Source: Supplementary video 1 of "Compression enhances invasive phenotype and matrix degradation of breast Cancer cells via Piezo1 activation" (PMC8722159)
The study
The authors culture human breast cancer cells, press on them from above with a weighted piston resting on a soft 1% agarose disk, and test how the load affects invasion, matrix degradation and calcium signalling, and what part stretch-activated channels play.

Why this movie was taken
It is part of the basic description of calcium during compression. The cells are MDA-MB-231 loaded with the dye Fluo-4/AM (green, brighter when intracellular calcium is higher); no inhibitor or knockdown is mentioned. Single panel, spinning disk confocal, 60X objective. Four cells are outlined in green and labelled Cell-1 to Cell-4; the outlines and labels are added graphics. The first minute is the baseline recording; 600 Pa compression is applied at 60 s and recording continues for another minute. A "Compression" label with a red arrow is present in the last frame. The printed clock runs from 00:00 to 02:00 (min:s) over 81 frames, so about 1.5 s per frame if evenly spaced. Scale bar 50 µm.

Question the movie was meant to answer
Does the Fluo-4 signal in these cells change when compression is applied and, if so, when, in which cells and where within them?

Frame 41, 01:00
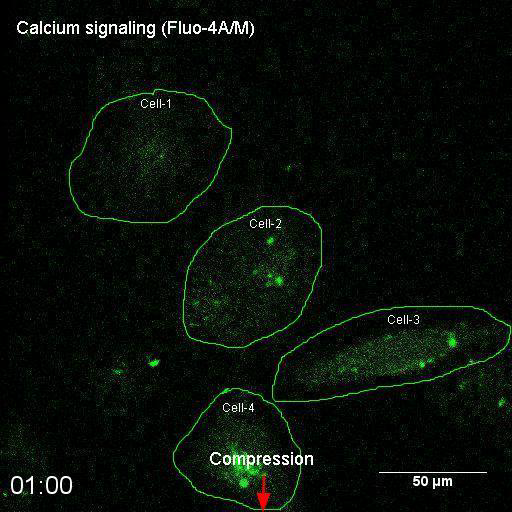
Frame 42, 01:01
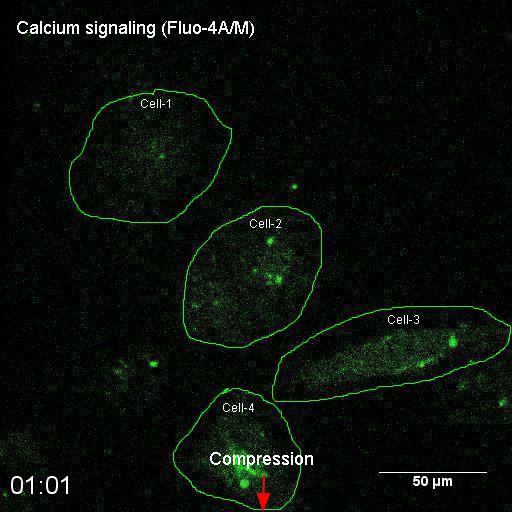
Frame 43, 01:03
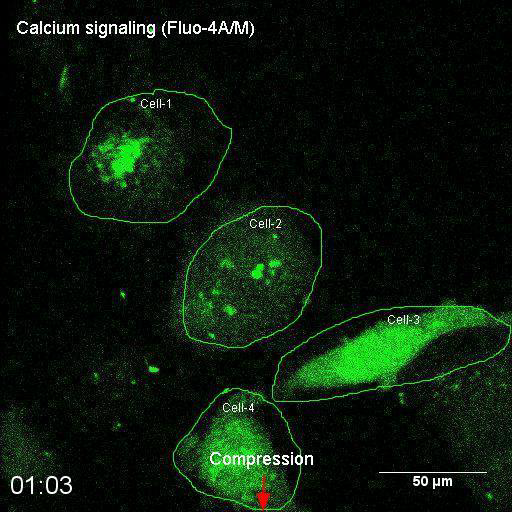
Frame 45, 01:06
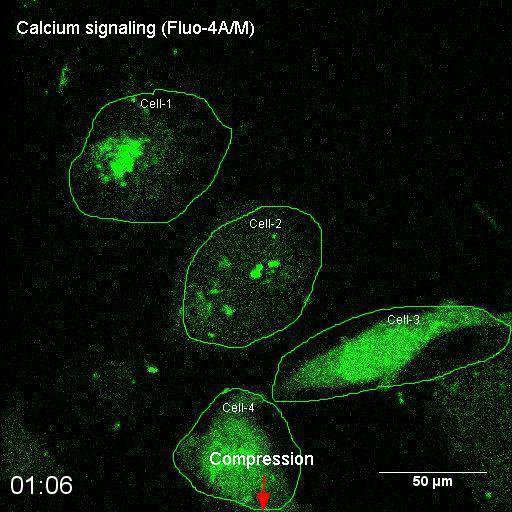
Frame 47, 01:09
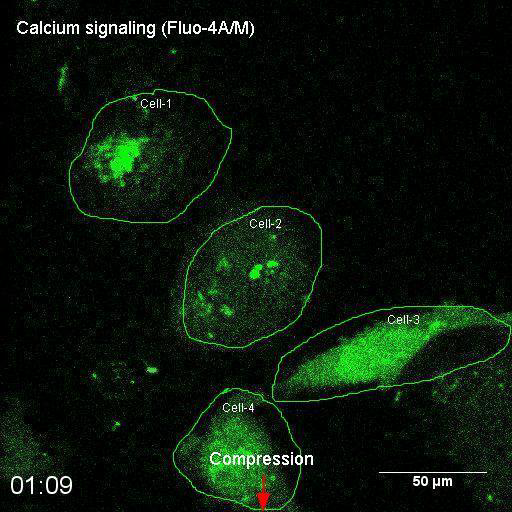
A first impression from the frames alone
Fluo-4 rise and mechanical rearrangement fall in the same frame step, so calcium latency may be under about 1.5 s and the load label early. Seen: at 01:00 and 01:01, under the Compression label, puncta and diffuse signal are essentially unchanged. By 01:03 every cell shows a new puncta pattern and Cell-2, Cell-3 and Cell-4 have brightened, with no intermediate state. Inference: the replaced puncta mark when force or refocusing really reached the cells. If so, the 1.5 to 3 s delay after the label is probably slow loading or label timing, and the cells responded within one frame interval. Known: stretch-activated channels open within milliseconds, so this is compatible with direct entry, but an optical jump would be just as synchronous.

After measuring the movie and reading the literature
Calcium rise and squeeze share one frame step
In all four outlined cells the calcium dye brightens in the same 1.5-second frame step in which the picture itself is rearranged, two frames after the "Compression" label, but the movie cannot give a true reaction time because the load is not recorded, the viewed plane jumps too, and a pause in recording cannot be excluded.

The decisive tests for a latency, a calcium-insensitive dye, a load readout and real acquisition times, do not exist for this movie. What follows is therefore a coincidence, not a measured delay.

Stretch-activated channels open in milliseconds, so a wait of seconds between load and calcium would hint at an indirect route. Here the "Compression" label appears at 01:00 and nothing happens for two frames. The first reader proposed that the wait belongs to the loading, because pattern and calcium signal change together.

They do. In 4 of 4 outlined cells frame 42 is at baseline and frame 43 is 2.1 to 5.2 times brighter, with no further rise in frame 44; 2 of 2 neighbours do the same. In 3 of 3 scorable cells the pattern is replaced in that step, and a loose fragment jumps 5 pixels when its usual step is 0.6. The cell-free ground shows no general gain step.

Some of the brightening is optical. A rod outside the outlined cells appears from nothing in frame 43 and stays, and Cell-1's new signal largely stays too. Some is probably calcium: Cell-2's diffuse signal fades from 2.1 times baseline to baseline and below while its hub stays matched, and Cell-3's halves while still well matched. Later the cells creep sideways, matching worsens, and two cells end below baseline, so the late return is not clean evidence. Whether the cells flattened or the focus shifted is untested; my area measure was inconclusive.

Reading "under 1.5 seconds" from this needs visible rearrangement to mark first force and the stamped clock to be continuous. Everything is already settled at frame 43, as fast loading or a pause would give. In the companion movie the jump falls on the label frame and empty ground brightens nearly fourfold, which shows that imaging conditions can change at the load step; the main movie has no such mark.

The paper already calls the signal instantaneous and plots 600 Pa at baseline at 60 s and at its peak by about 63 s. The 400 Pa mean climbs until about 69 s, so a one-step peak is not general, and the 200 Pa mean is a flat step. Blockers and knockdowns remove the G-GECO rise. MDA-MB-231 cells pressed by a pillar show force and ratiometric calcium rising together. The biology is ordinary; what remains is a caution that single-dye, single-plane amplitudes at the loading step mix calcium with geometry.

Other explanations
(a) Mostly optical jump: likely for Cell-1 (1 of 4, about 0.7); about 0.2 for Cells 2-4. For: rod, replaced puncta, no reference dye, late creep; in Fig. 3b the 200 Pa mean is a flat non-decaying step of about 1.3x, as an optical offset would be. Against: Cell-2 and Cell-3 fade while matched; G-GECO blocker means do not rise with EGTA, GsMTx4 or knockdown.
(b) Recording paused or restarted while the weight was placed, so the 42-43 gap is unknown: about 0.3, compatible with the best explanation. For: everything is settled at frame 43, and in S2 ground mean goes 5.9 -> 22 and SD 0.66 -> 3.7 at the label frame. Against: no ground step in the main movie; the fragment can be followed across. S2's first frame is also brighter than its second, so a brightness step alone is not proof of a pause.
(c) Load at the label, true delay of 1.5-3 s: about 0.15. Nothing visible moves in frames 41-42, but force may precede visible motion; the 400 Pa mean in Fig. 3b climbs over 63-69 s, so peaking in one step is not general.
(d) Gain change in the main movie: about 0.02.
(e) Rigid sideways shift alone: about 0.03.

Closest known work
PMC8722159 (source, opened in passages and figures): same cells, load and calcium rise, called instantaneous and plotted; not related to the moment of deformation or focus.
Nearest other paper: PMC9016622 (opened in passages): MDA-MB-231 pressed by a PDMS pillar; on first contact the load cell registered force "accompanied by" a rise in cytosolic calcium, with ratiometric Fluo-4/Fura Red and background correction for focal drift. It has the controls missing here; different device; I saw no sub-1.5 s latency in the passages read.
PMC10356793 (opened in passages): AFM compression of HEK293T cells with a Piezo1 reporter, imaged at 100-300 ms; 250 ms compressions give fast responses, abolished by GsMTx-4; cytosolic GCaMP lasts about 18 s.
PMC11166569 (opened in passages): nanopipette contact is detected before the probe enters the viewed plane, so visible change need not mark first force.
PMC7318612 (opening of abstract only): axial-motion artefacts corrected with a second channel.
Left as new: only the description of the coincident picture change in this movie and the caution it implies.

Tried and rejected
Gain change in the main movie. Duplicated frames: none. Rigid shift. Onset from extrapolated decay: no rising phase, not attempted. Fragment as brightness control: near clipping. Footprint area as flattening: Cell-2 and Cell-3 go in opposite directions, so flattening is not measured here. Return to baseline at fixed geometry to the end of the movie: weakened, matching falls late. Video S2 as timing confirmation: ground jumps with the cells. Misplaced first-pass ROIs (part of 5) replaced.

